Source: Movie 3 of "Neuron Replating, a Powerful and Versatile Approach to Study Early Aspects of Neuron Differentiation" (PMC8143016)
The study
The authors isolate hippocampal neurons from embryonic day 18.5 mice, introduce genes by electroporation before plating, and in some cultures detach and replate the neurons after 2 days in vitro. They compare replated with non-replated neurons in shape, growth cones and actin behaviour.

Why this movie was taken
It is the non-replated example in the live-imaging comparison of actin in growth cones (the actin-rich tips of neurites). It shows one growth cone of a C57Bl/6 mouse neuron after 1 day in vitro, not replated and with no guidance cue added. The neuron expresses LifeAct-GFP, which labels actin filaments (F-actin); the single panel is greyscale, brighter meaning more LifeAct-GFP signal. Imaged on a Leica Thunder microscope at 37°C with regulated CO2. Stated interval 5 s for 5 min; the printed clock runs from 0 to 300 sec, though the file has 57 frames, so the clock should be used for timing. Scale bar 2 µm.

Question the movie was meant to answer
How does F-actin in the growth cone of a non-replated neuron change and move over 5 min, as a reference for replated neurons?

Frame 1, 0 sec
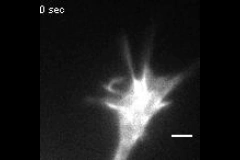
This is the growth cone at the tip of a young hippocampal neurite, the motile structure that explores the substrate and pulls the neurite into new territory. In growth cones generally, actin filaments are packed into parallel bundles in filopodia and a branched meshwork in the veils (lamellipodia) between them. Filaments polymerise at the membrane while myosin II and the push of new assembly drive them rearward. The balance between assembly, this retrograde flow and adhesion decides whether an edge advances or withdraws, while microtubules, unlabelled here, mostly occupy the centre. With no guidance cue added, the movie tests how this machinery behaves spontaneously in a neuron that was never detached, as a baseline for replated ones.

At the start the growth cone is spread and already polarised into protrusions. Two filopodia reach roughly 5 µm forward from a LifeAct-rich core, a thin, dimmer veil spans the gap to a third, oblique protrusion, and short, dense spikes project from both flanks. A faint curved actin band beside the core is probably a ruffling veil edge or a bent filopodium. The core's intensity partly reflects thickness and unbound probe, and it is near saturation, so F-actin density there cannot be judged. Which protrusions are growing remains open.

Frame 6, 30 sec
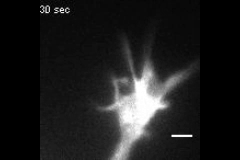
The growth cone is remodelling its edge locally, withdrawing one veil while its two forward filopodia hold nearly constant length. Between the right forward filopodium and the oblique protrusion, the veil margin becomes a notch, retreating about 0.5 µm and leaving the protrusion as a separate, thicker finger. Rearward actin flow and disassembly probably outpaced assembly at that margin, although the veil could also have folded up. A narrow web widens at the base of the right forward filopodium, so the loss is not general.

On the opposite flank, the curved band straightens within 10 s into a rod rooted near the flank spike, swings upright, then bends over at its tip. This favours a flexible filopodium over a ruffle edge, probably turned by forces at its base. A small spike near the neck appears and fades within the interval. The core brightens and spreads, suggesting thickening or actin gathering, but saturation prevents separating these.

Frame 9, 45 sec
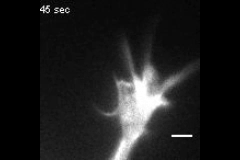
The growth cone is now building veil on the flank opposite the earlier notch. The dark gap between the upright rod and the core shrinks and fills within 15 s, extending LifeAct-labelled lamella about 1.4 µm forward. Branched actin assembly probably filled the space, although a very thin veil already there could have thickened or settled into focus. The bent tip becomes a bright transverse rim on this sheet, so my flexible-filopodium reading is weakened: rod and tip may have been the thick, ruffling margin of a veil all along.

Just behind it, the flank filopodium bows as its proximal part shifts about 0.5 µm rearward while its tip lags. That fits retrograde flow dragging its base against an adhering tip, though flow itself is not resolved.

The core dims on the veil side as the neurite shaft brightens, suggesting that cytoplasm and actin are redistributing; thickness or focus could contribute. The two forward filopodia largely persist.

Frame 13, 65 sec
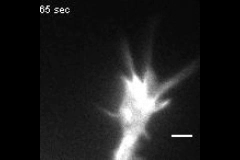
The growth cone withdraws the veil it has just built and gathers actin toward its core. Within about 5 s the new sheet narrows and its transverse rim collapses into a short, dense spike, which then merges with the core; the margin ends about 0.8 µm further in. Myosin-driven contraction or folding probably explains such speed better than disassembly alone, although loss of adhesion could also let the sheet recoil.

Behind it, a LifeAct-rich focus forms near the root of the flank filopodium and strengthens over 15 s, perhaps a local actin node or folded membrane. The filopodium straightens as its root moves rearward and its tip lags, supporting my earlier idea of a dragged base, though tension could have removed the slack.

The opposite flank spike splays, then swings forward as a rod with a web at its base, and a small neck spike reappears. The oblique protrusion thins and dims, while both forward filopodia persist: remodelling remains local, without net advance.

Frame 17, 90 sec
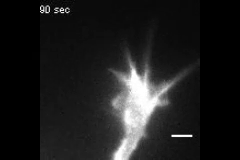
The growth cone turns its protrusive effort back to the flank where it lost a veil, now slightly farther back. Faint LifeAct signal spreads from that flank by 75 sec, and within 5 s it resolves into a sheet with a brighter rim, about 1.4 µm beyond the core. Branched actin assembly probably drives it, the rim being a dense or ruffled margin, although an existing thin sheet could have settled into focus. The flank filopodium behind it fades and is gone by 90 sec, either retracted or absorbed by the veil.

Ahead of the sheet, the short spike left by the earlier collapse merges with the core, then a filopodium emerges there, reaching roughly 2 µm by 90 sec. Assembly at its tip could account for this, but so could a hidden bundle swinging outward.

The opposite flank rod collapses into a dim fan, while the persistent LifeAct focus supports a stable actin node or fold. The oblique protrusion sharpens abruptly between 80 and 90 sec along with the forward filopodia, so a focus change is likely and its earlier dimming may partly have been focus. The forward filopodium on the veil's side loses about 0.7 µm of its dim outer end; part of this precedes the focus change, so some real shortening is likely.

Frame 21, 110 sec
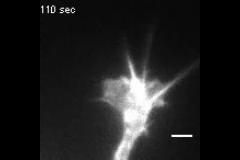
The growth cone is widening on both flanks, using filopodia as struts for new veil while gaining no ground forward. A filopodium emerges from the corner of the recent flank sheet by 95 sec. The forward flank filopodium tilts rearward about 1 µm at its tip, and from 100 sec LifeAct-labelled veil fills the space between them. The concave margin between these struts then advances nearly 1 µm in the last 5 s, leaving a broad sheet reaching about 2.5 µm from the core. Branched actin assembly probably drives this filling, although flattening of slack membrane could add to such speed. The forward flank filopodium is absorbed into the veil's leading margin.

A fainter web also refills the notch beside the oblique protrusion, so that earlier withdrawal was reversible. The persistent LifeAct focus enlarges, perhaps collecting actin carried rearward. The neck spike returns and splays as the neck behind it narrows, possibly by cortical contraction. Both forward filopodia persist, still serving as stable scaffolds.

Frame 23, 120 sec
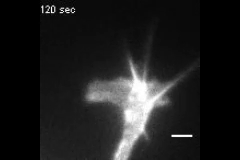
The growth cone pushes its flank veil out as a single directed lobe, at right angles to the neurite. The margin advances about 0.8 µm in each 5 s step, reaching roughly 4 µm from the core. It runs along the corner filopodium, engulfs it and slightly passes its former tip, supporting the strut idea. The steady pace at roughly 10 µm/min favours active branched actin assembly over flattening of slack membrane, although a thin leading sheet below detection remains possible. A LifeAct-rich band builds at the lobe's rear corner, where that filopodium was absorbed; it is probably an incorporated bundle or an early ruffle.

Meanwhile the saturated core shrinks and the LifeAct focus becomes more compact, reversing its recent enlargement. Cytoplasm and actin may be moving into the lobe, though thinning or focus would look similar. The opposite fan lengthens slightly and the neck spike sharpens, while the forward filopodia persist without advancing, so outgrowth remains sideways.

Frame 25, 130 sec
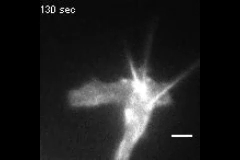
The growth cone keeps driving its flank lobe outward, now turning it slightly rearward, away from the direction of the neurite. The margin gains about 0.8 and then 0.7 µm in successive 5 s steps, reaching almost 6 µm from the core, while the tip narrows and a shoulder is left on its forward side. Assembly is therefore probably concentrating at the rear half of the tip. The LifeAct-rich band stays roughly in place and spreads as the edge passes it, which argues for new actin added at the margin rather than a sheet sliding out whole, and makes a rearward-moving ruffle less likely.

The saturated core shrinks again and the shaft dims, consistent with material feeding the lobe, though thinning or focus remains possible; the compact LifeAct focus persists. On the opposite flank, the fan opens into a loop, then fills as web below the oblique protrusion. The neck spike lengthens, then disappears within 5 s. Of the two forward filopodia, the far one holds, but the one beside the lobe is fading along its outer half while nearby structures stay sharp. It may be thinning, retracting or lifting off as the lobe grows.

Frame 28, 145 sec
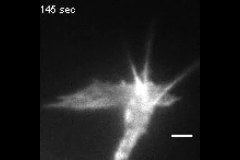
The growth cone is shifting its flank lobe from broad veil expansion to pointed, spike-led extension, and the advance is slowing. The tip gains about 1.0, 0.8 and then 0.6 µm in successive 5 s steps, reaching roughly 8 µm from the core, where it meets the edge of the field. It tapers by 140 sec and carries two spikes by 145 sec, the rear one leading. Branched filaments at the margin are probably converging into parallel bundles that elongate as nascent filopodia, though the veil between the spikes could instead have stalled around bundles already inside it. The LifeAct-rich band stretches into streaks along the lobe's rear side, in line with the leading spike. This favours an incorporated or forming bundle over an early ruffle. The forward shoulder barely moves, so extension stays confined to the tip.

The opposite web also sharpens, extending about 0.7 µm with a brighter rear rim, so this conversion is not unique to the lobe. The LifeAct focus shrinks and dims, suggesting that the node or fold is dispersing, though focus could contribute. The forward filopodium beside the lobe loses over half its mid-shaft signal and its tip draws back about 0.3 µm, while its far neighbour stays in place without advancing. Retraction beside a growing lobe fits redistribution of actin, but thinning would look similar.

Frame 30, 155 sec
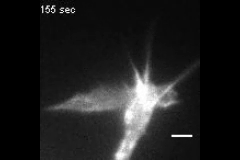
The growth cone stops extending its flank lobe and begins to narrow it, as actin gathers again around the core. The lobe's tapered end makes no measurable gain by 150 sec, then slips slightly back by 155 sec; its faintest tip lies at the edge of the field, so a small further extension could be hidden. The forward spike is absorbed or withdrawn within 5 s, leaving a single point, while the lobe's forward margin retreats about 0.5 µm and its rear edge shifts about 0.3 µm rearward. Assembly has probably fallen to match or trail retrograde flow and disassembly, with the lobe pivoting slightly; fading of its thin margin below detection could exaggerate the loss.

The LifeAct focus strengthens by 150 sec and then joins the core through a curved band, so my earlier reading that it was dispersing was premature. A contractile actin arc at the lobe's base would fit, though thickening or focus could contribute. The opposite web thins behind a dense rear rim, becoming a loop again. The forward filopodium beside the lobe continues to shorten, leaving only about 2.5 µm detectable, roughly half its initial length, while the other keeps its length.

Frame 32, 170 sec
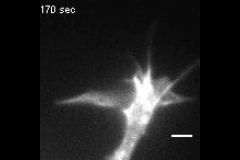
The growth cone retracts its flank lobe while the opposite flank extends, so protrusive effort is switching sides. The lobe's tip slips back only about 0.2 µm by 160 sec, then roughly 0.8 µm over the next 10 s. Its body narrows to about half as both margins draw in, reversing the slight rearward pivot, and LifeAct signal thins near the core. Retrograde flow and disassembly now probably exceed assembly. Sideways collapse or folding could explain the dense remaining strand.

The LifeAct focus becomes a pointed corner where the lobe's concave rear margin meets the core. That shape suggests tension and fits contraction at the base, though myosin is unlabelled.

The opposite web sharpens and gains about 1.4 µm, roughly half by 160 sec, while the veil ahead of the oblique protrusion bulges forward about 0.5 µm. The core's dense actin also spreads into two forward prongs, one bearing a lateral spike. The forward filopodium on the lobe's side stays dim and at about half its starting length, and its base shifts about 0.3 µm toward its longer neighbour. The prongs are therefore probably veil or thickening at the filopodial bases rather than tip growth.

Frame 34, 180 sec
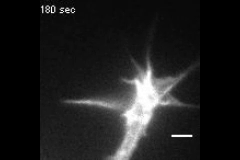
The growth cone is condensing its flank lobe into a single strand faster than it shortens it, while the opposite flank converts veil into filopodium. The lobe's forward margin sweeps back about 0.8 µm onto a nearly stationary rear margin, more than halving its width, while its tip slips about 0.7 µm, only a tenth of its length. The LifeAct signal concentrates into a narrow, bright strand, supporting the earlier sideways-collapse idea over disassembly alone. Filaments may be zippering into a bundle, although a folded sheet would look similar. The tip probably remains partly adherent. At its base, the core corner sharpens and shifts slightly rearward, still fitting local tension.

The opposite web's spike extends beyond the field by 175 sec, at least 0.6 µm further, and tilts rearward, probably through bundle elongation. Veil also spreads along the oblique protrusion, its bulge flattening into a taut margin, which again fits a strut.

The lateral spike brightens and lengthens slightly while its prong shortens. Both forward filopodia keep their positions, the one on the lobe's side still short; its base brightens, but its tip is too faint to confirm growth.

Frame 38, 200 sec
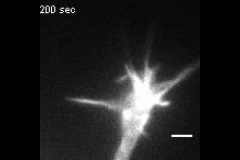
The growth cone abruptly loses the extension on the flank opposite its lobe, another failed exploratory probe. The web's long spike tilts rearward by 185 sec, then within 5 s only a blunt, LifeAct-dense stub of about 1 µm remains, at least 2.5 µm shorter. At over 30 µm/min, this outpaces the retrograde flow usually reported for growth cones. Lost adhesion with elastic recoil or folding is therefore more likely than disassembly alone, although the distal spike could have lifted out of focus. The stub then barely changes.

The lobe's strand slips only about 0.3 µm, mostly by 190 sec, and then holds, supporting an adherent tip. The pointed core corner rounds into a compact focus as hazy signal spreads ahead of it, suggesting that local tension has eased or new veil is forming.

The lateral spike swings forward and thickens into a prong, while a dim side spike appears near its tip, perhaps a branching or bending bundle. The core's saturated area expands forward, yet the forward filopodia show no clear advance.

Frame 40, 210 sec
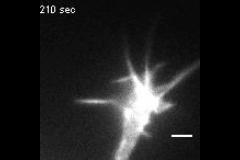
The growth cone resumes withdrawing its flank lobe while reopening the opposite flank, so its two sides again behave oppositely. The lobe's tip slips back about 0.5 µm in each 5 s step, ending the hold it kept through 200 sec. The strand's LifeAct-rich segment moves inward with the tip as its dim root kinks near the core. Loss of tip adhesion, letting rearward flow or tension carry in the whole bundle, explains this better than disassembly at the tip alone, although redistribution of actin along the strand could look similar.

The opposite stub bends into an elbow by 205 sec, then opens into a triangular web by 210 sec, its tip about 0.6 µm farther out. This supports folding in the earlier collapse, though new branched assembly could also fill the web.

The dim side spike lengthens by about 0.4 µm from a stable root, favouring a growing branch over bending. Its prong swings into line with the shortened forward filopodium, probably joining that bundle, and the combined filopodium regains about 1 µm of detectable length. A new side branch, curved at first, also appears beside the other forward filopodium. Bundle growth has thus restarted at the front.

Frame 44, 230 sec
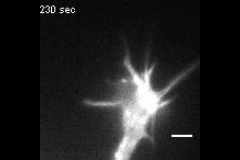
The growth cone slows the withdrawal of its flank lobe while filling the angle ahead of it with thin veil. The strand's tip slips back only about 0.2 µm per 5 s, less than half its recent pace, so some adhesion or drag probably persists. A dim LifeAct haze spreads forward from the strand's root by 220 sec, which fits sparse branched actin, though settling membrane could look similar. The side spike at its forward edge fades to an isolated LifeAct-rich focus, probably a bundle disassembling or buckling.

On the opposite flank, a faint filopodium about 2.4 µm long appears within 5 s, then sweeps rearward until it meets the lengthening neck spike by 225 sec, enclosing a gap that narrows. Such speed suggests an existing filopodium swung into focus rather than pure tip assembly; filopodia of other cells sweep about their bases [PMC8960877]. The triangular web condenses into a rod again.

Saturated signal retreats from the neck as dense actin reaches farther along the forward filopodium that had shortened, and its detectable tip advances by roughly another 0.5 µm. That fits renewed bundle assembly or forward redistribution of actin, though thickness could contribute.

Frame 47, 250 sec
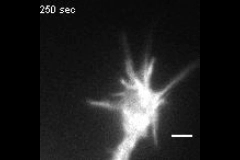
The growth cone is drawing its lateral actin protrusions rearward while a forward side branch lengthens. On the lobe flank, a thin spike at the veil's edge drifts back about 1 µm over 20 s. That pace, near 3 µm/min, is within the range reported for retrograde flow, although sideways pivoting could contribute. The main strand's root also shifts rearward while its tip slips only about 0.3 µm, again suggesting an anchored tip. The isolated focus lengthens into a short spike joined to the core, so it was more likely a bent or tilted bundle than one disassembling.

On the opposite flank, a rod emerges by 235 sec, sharpens by 240 sec and is gone as a separate structure by 250 sec, when the neighbouring rear-pointing filopodium is brighter; the two have probably zippered together.

The forward side branch gains about 0.6 µm, mostly after 240 sec, supporting bundle growth. Saturated signal returns toward the neck, undercutting the suggested forward redistribution, though thickness remains a confounder.

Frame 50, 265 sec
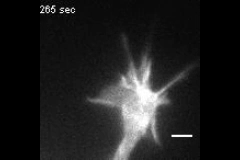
The growth cone launches a second veil on the lobe flank, reusing the retracted lobe's remaining strand as its rear strut. The thin spike that had been drifting rearward lies as a streak within the veil's edge by 255 sec and is no longer distinct by 260 sec. LifeAct-labelled web then spreads outward along the strand with a concave margin, and within another 5 s the margin bulges convex, about 2 µm beyond its 250 sec position. That bulge favours active pushing by branched actin over membrane merely stretched between struts, although flattening of slack membrane could contribute. The strand's tip stays put throughout, further supporting its anchorage. At the veil's forward edge, the short spike lengthens slightly, then swings upright and shortens as the sheet arrives.

The core's saturated signal shrinks and divides as the shaft dims, as happened during the first lobe; cytoplasm and actin may be feeding the veil, though flattening would look similar. The opposite stub widens into a small fan. The forward side branch stops lengthening, so its growth was brief.

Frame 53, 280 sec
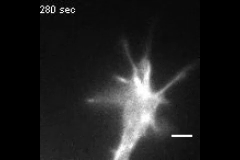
The growth cone stops pushing its second flank veil forward and starts to take apart the strut behind it. The veil's bulge flattens within about 5 s, then the sheet becomes dimmer and diffuse. The strand's shaft merges into this haze by 280 sec, leaving a LifeAct-rich focus at an almost stationary tip. The bundle has probably loosened or thinned while its tip stays anchored. A sheet lifting from the substrate would blur similarly, though nearby structures remain sharp. Haze also spreads just behind the former strand, perhaps new veil.

At the veil's forward edge, the short spike kinks into a compact focus by 270 sec, then swings outward and straightens to over 1 µm, so it is probably a hinged bundle rather than a newly polymerised one.

On the opposite flank, the rear-pointing filopodium shortens by about 1.5 µm to a stub as faint haze appears beside it, possibly a bundle giving way to veil. Ahead, the side branch merges into a webbed prong, while the core's saturated signal splits into two patches as the shaft brightens.

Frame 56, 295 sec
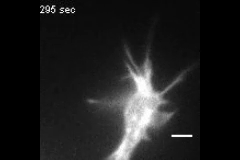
The growth cone clears its second flank veil while building a new one on the opposite flank, again switching protrusive effort between sides. LifeAct haze ahead of the strand recedes to a rounded core margin as the strand's tip stays put, its LifeAct-rich end lengthening from a focus into a short rod. The veil's actin has probably disassembled or flowed rearward from a still-adherent bundle, though lifting of the sheet remains possible.

Opposite, the earlier haze becomes a triangular fan within 5 s, absorbing the rear-pointing stub. This supports bundle-to-veil conversion, probably through branched assembly. The fan's pointed corner swings forward nearly 1 µm by 290 sec, then holds.

The short spike forks at 290 sec, and its main branch swings alongside a forward filopodium, supporting a hinged bundle. That forward filopodium, on the strand's side, shortens again by about 0.5 µm, while the other holds. Dense actin spreads into a band along the neck, perhaps by gathering or thickening. Nearly five minutes of vigorous remodelling have produced no clear forward advance of the core.

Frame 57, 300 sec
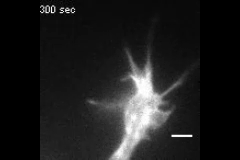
The growth cone consolidates its newest fan while tidying the forward side branches, and it ends the movie without having advanced. The fan's forward margin gains a LifeAct-rich rim and its interior brightens, while its dense corner draws back about 0.3 µm with a dim tip bent forward. This suggests that outward pushing has stalled as filaments compact along the edge, perhaps an early ruffle or bundle, although thickening would look similar.

Ahead, the fork's main branch is lost as a separate structure beside a forward filopodium whose base broadens, so the two probably zippered together, though rapid retraction is possible. The fork's lesser arm sharpens. The same filopodium loses another 0.3 µm or so from its tip, so it is still retracting or thinning.

On the other flank, the anchored strand's shaft reappears as a bowed line, so my earlier idea that the strut was being dismantled looks too strong; veil probably masked it.

Over 5 min, this non-replated growth cone cycles veils and bundles on both flanks, and one of its two forward filopodia halves in detectable length, recovers and shortens again: active exploration without net outgrowth.

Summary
The growth cone remodels its edge by cycling F-actin between veils and bundles. Branched assembly probably pushes veils out, while retrograde flow, contraction and loss of adhesion draw them in; LifeAct does not separate these processes. From 0 to 65 sec it withdraws one veil beside the oblique protrusion, then builds and collapses another on the opposite flank. From about 75 sec it drives a sideways lobe from that flank, extending at roughly 10 µm/min and reaching about 8 µm from the core, the edge of the field, by 145 sec. The lobe stalls by 155 sec, narrows to a LifeAct-rich strand by 180 sec and shortens through 230 sec. Meanwhile the other flank extends a spike by 180 sec and loses most of it by 190 sec. A second, smaller veil spreads along the remaining strand by 265 sec and clears by 295 sec, as a fan forms opposite. The forward filopodium beside the lobe shrinks from about 5 to 2.5 µm of detectable length by 155 sec, recovers by 250 sec and shortens again to about 3.5 µm; the other changes less. The core does not clearly advance.

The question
The movie partly answers the question. F-actin reorganises within seconds, mostly sideways: veil expansion (75–145 sec), stalling (145–155 sec), condensation into a strand (160–180 sec), renewed veil (250–265 sec) and opposite fan (285–300 sec). The filopodium beside the lobe recovers only after a neighbouring prong swings into line with it (205–210 sec), so its continuous identity is uncertain. Retrograde flow is only hinted at, chiefly by a spike drifting rearward near 3 µm/min (230–250 sec), within the 2–5 µm/min measured in neuronal growth cones [PMC10875621, PMC5575062]. A focus change near 80–90 sec, core saturation and thickness prevent measuring F-actin amount. One growth cone illustrates the reference behaviour but cannot define it, and no replated cone is shown here.

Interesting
Protrusion sometimes switches flanks. The lobe retracts as the opposite side extends (150–185 sec), and the second veil clears as the fan grows (280–295 sec). The flanks may compete for actin or membrane tension; in neutrophils, protrusion raises tension that limits actin assembly elsewhere [PMC4900667]. Confidence is low: frame-to-frame changes in signal-covered area on the two flanks are only weakly opposed, and the relation nearly vanishes, except in the brightest signal, without 150–190 sec. Cross-correlating edge velocities across many cones, with tension perturbed, would test this.

The collapsed lobe leaves a strand that supports the next veil; its tip moves only about 0.4 µm from 230 to 300 sec. Adhesion may preserve a site for renewed protrusion; in fibroblasts, filopodial adhesions mature where neighbouring lamellipodia cycle [PMC4167701]. Confidence is moderate for reuse, lower for adhesion. Image paxillin with TIRF, and inhibit Arp2/3 to test veil regrowth.

The opposite spike loses at least 2.5 µm within 5 s (185–190 sec), and its stub reopens as web by 210 sec. This suggests recoil or folding rather than disassembly alone. Confidence is low to moderate, since defocus is possible. Fast volumetric imaging with a membrane marker, with and without myosin inhibition, would distinguish these.

